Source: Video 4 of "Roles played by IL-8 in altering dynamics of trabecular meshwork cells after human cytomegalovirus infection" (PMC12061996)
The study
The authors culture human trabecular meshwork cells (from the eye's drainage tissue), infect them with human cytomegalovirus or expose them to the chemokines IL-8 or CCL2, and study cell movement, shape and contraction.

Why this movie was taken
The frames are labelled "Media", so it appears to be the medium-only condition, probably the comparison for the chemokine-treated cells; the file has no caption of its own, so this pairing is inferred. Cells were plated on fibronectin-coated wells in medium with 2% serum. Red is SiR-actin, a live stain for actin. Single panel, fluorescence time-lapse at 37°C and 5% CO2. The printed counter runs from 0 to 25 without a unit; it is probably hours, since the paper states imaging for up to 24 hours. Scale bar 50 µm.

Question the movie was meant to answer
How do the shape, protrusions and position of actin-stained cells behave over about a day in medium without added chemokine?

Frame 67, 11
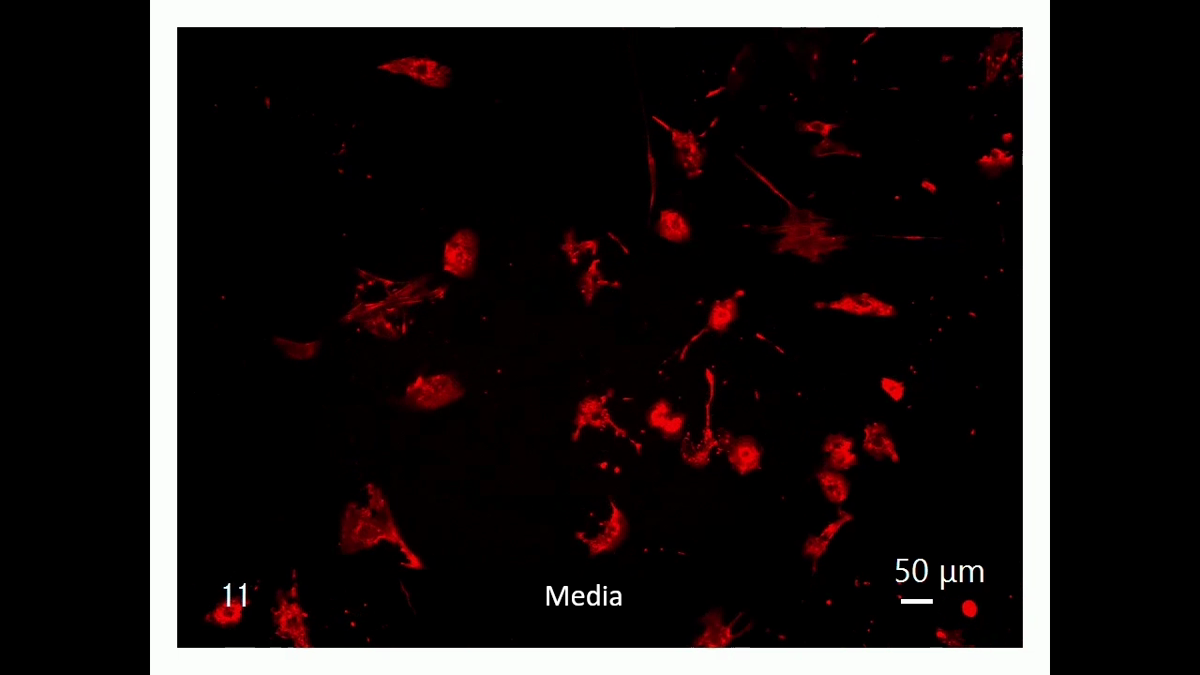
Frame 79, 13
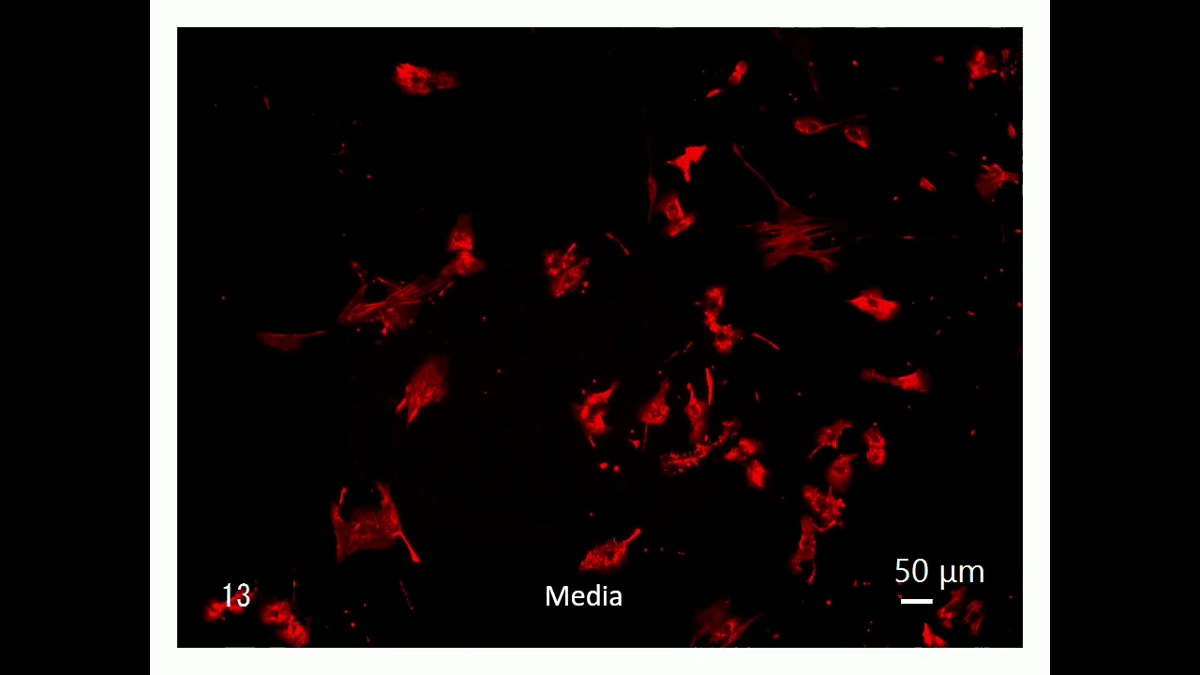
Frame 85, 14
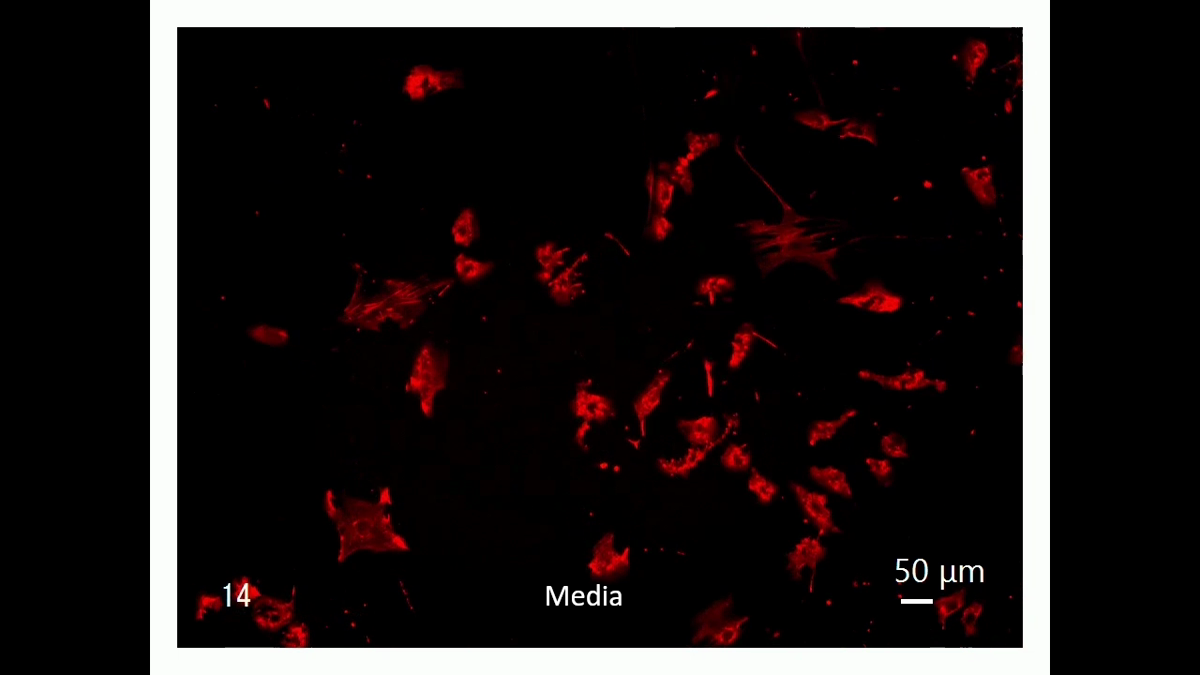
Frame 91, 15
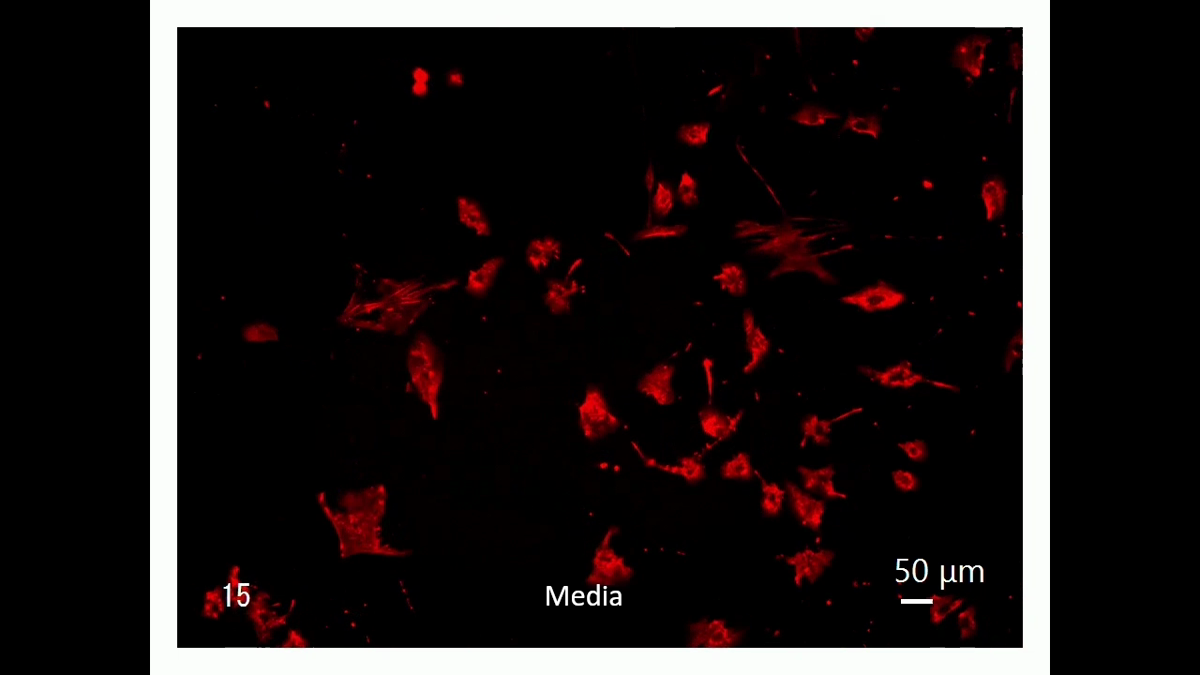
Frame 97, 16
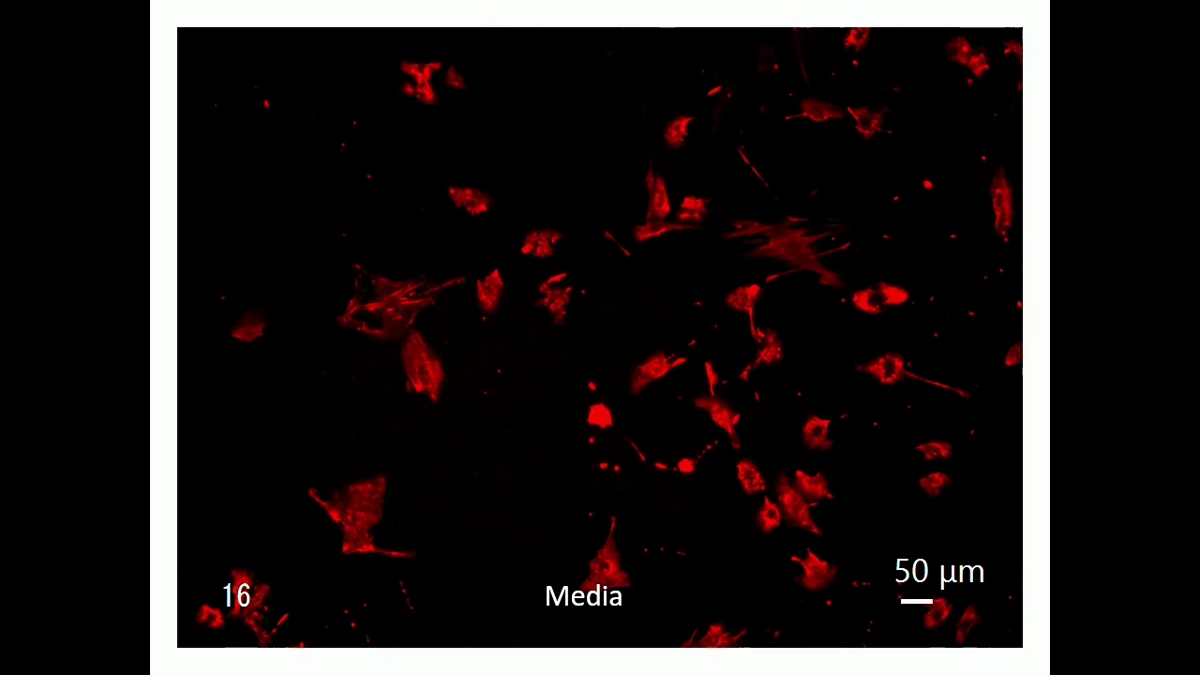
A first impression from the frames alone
Apparent division-to-division time of only about 12-13 clock units, nearly matched between sisters. Seen: the star-shaped cell becomes two cells by clock 11. Two cells traced back to it each become two by clock 24. A probable daughter of the oval cell that divided between clocks 12 and 13 rounds at clock 24 and is a pair at clock 25. Established: primary human trabecular meshwork cells usually proliferate slowly, and low serum should slow them further. Sister cells often have similar cycle lengths. Inference: if the counter is in hours, this cycle is surprisingly fast. It would point to a highly proliferative or transformed subpopulation, a strong release from arrest after plating, or a counter that is not in hours. Lineage was followed by position across steps of about one clock unit, so swapped identities remain possible. Proliferation also matters for the study, because it changes cell positions and density in the control arm.

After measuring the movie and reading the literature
Some cultured eye-drain cells redivide within 12–15 hours
In one medium-only movie, 7 of 17 daughter cells that could be followed divided again 12 to 15 hours after birth and 3 more had rounded up to divide, far faster than the 2.5 to 4 day doubling published for early-passage human trabecular meshwork cells, but sisters usually did not match.

What could not be tested comes first. There is no nuclear label and no identity marker, images are one unit apart, there is a single medium-only field, and the sister match came out against the claim. What survives is narrower: some cells in this culture divide again within 12-15 hours.

In the parts of the field I followed, nine mothers divide by clock 13 and give 17 daughters that can be followed to the end. Seven complete a second division at about 12 to 15 units, three more are only rounded up in the last image, and seven do neither. The star cell is the clearest completed case: round at clock 10, two cells at 11, and its isolated daughter round at 23 and paired at 24. Rounding is measurable there as a loss of area, a smooth outline and about 1.5 times the median actin signal. The oval-cell case is probable, with a contact at clock 21. One of the seven, in the dim top strip, is weak.

The first reader saw nearly matched sisters. Over eight full pairs only two match; in five, one sister divides or rounds and the other does not, and in one neither does. Within a truncated record those mismatches may be as small as an hour, so synchrony is neither shown nor excluded.

The counter is in hours. The Media panel of Figure 5B is this movie's clock-6 image, and the legend says 6 hours.

The interval is not the culture's average. First divisions begin near hour 9, so 25 hours can only reveal cycles up to about 15. Object counts double in about 20 hours, with 19-24 in the other three movies, one field each. One crop in each of those movies gave one probable fast case in HCMV and none in CCL2 or IL-8.

It is nevertheless quick. Passage-1 trabecular meshwork cells are reported to double in 2.5-4 days, although that measure includes non-dividers; marrow stromal cells divide every 20±4 hours. Re-entry after plating from a confluent stock fits the absence of clear mitoses at clocks 0-8 but is inferred. A foreign or transformed fraction cannot be judged without markers.

The paper's text that I searched does not mention division in these movies, and all seven supplementary images are blots. A practical point remains: cells multiply during a 24-hour motility recording, and how dividing cells were handled is not stated. A nuclear label at ten-minute steps over 72 hours, with identity markers, would settle it.

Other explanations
1. Counter not in hours (about 5%). Against: Fig. 5B match. Slightly for: a live SiR-actin study calls about 2 h typical for TM mitosis, while round cells here usually fill one image; that 2 h includes stages outside full rounding. Speed is only a loose check: 5 eyeballed tracks give 9, 12, 20, 24 and 27 µm per unit against a plotted mean of about 16 µm/h.

2. Lineage swaps (about 15% that most cases are wrong; under 5% for sister A). For: hourly images, contacts at clocks 18-19 and 21, crowded cluster. Against: several families agree, clean ones included.

3. Rounding is detachment or death (under 5% for the 7 completed cases, which become two cells; untested for the 3 round only at clock 25).

4. Transformed, contaminating or misidentified fraction (about 15%, can coexist with the best reading). For: faster than published TM doubling. Against: no marker evidence; not restricted to one compact cell type, since spread and elongated cells also divide. Three large stress-fibre cells did not divide, too few to define a class.

5. Truncated record: true, and why no mean cycle is claimed.

6. Rising brightness inflates object counts; it does not create the lineages.

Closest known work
Nearest: PMC6667097 (opened): passage-1 human TM cells, population doubling 2.5-4 days. Same cell type; different donors and medium, and a population measure that includes non-dividers, so it is not a direct cycle-time comparison. Left as new: single-cell re-division intervals of 12-15 h in a commercial TM culture.

PMC7693753 (opened): SiR-actin imaging of one dividing human TM cell; no cycle length.

PMC13473582 (opened): human marrow stromal lineages, division time 20±4 h, with dividing and non-dividing cells in the same colonies and strong kin synchrony. Same mix of dividers and non-dividers; synchrony is not shown here (2 of 8 pairs).

PMC9914240 (opened): human TM cells proliferate when subconfluent and become quiescent after confluence; no single-cell timing.

PMC7090161 (opened): ROCK inhibitor raises TM cell number and Ki67; no single-cell timing in the passages read.

Ten searches surfaced no single-cell intermitotic time for TM cells; title/abstract search only.

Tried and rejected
Rejected after counting: sisters generally matched (2 of 8 pairs). Rejected: 12-14 h as the typical cycle (truncation, 7 of 17 undivided, object doubling about 20 h). Rejected: a distinct small-cell population beside non-dividing large cells (only three large cells, and spread cells divide too). Rejected: clock in another unit (Fig. 5B match). Rejected: spliced frames (one new image per unit). Not claimed: any chemokine or virus effect on division (one field each). Automated round-cell counts missed touching doublets, so divisions were read by eye; area, solidity and signal were measured only for the star, oval and right-hand families.

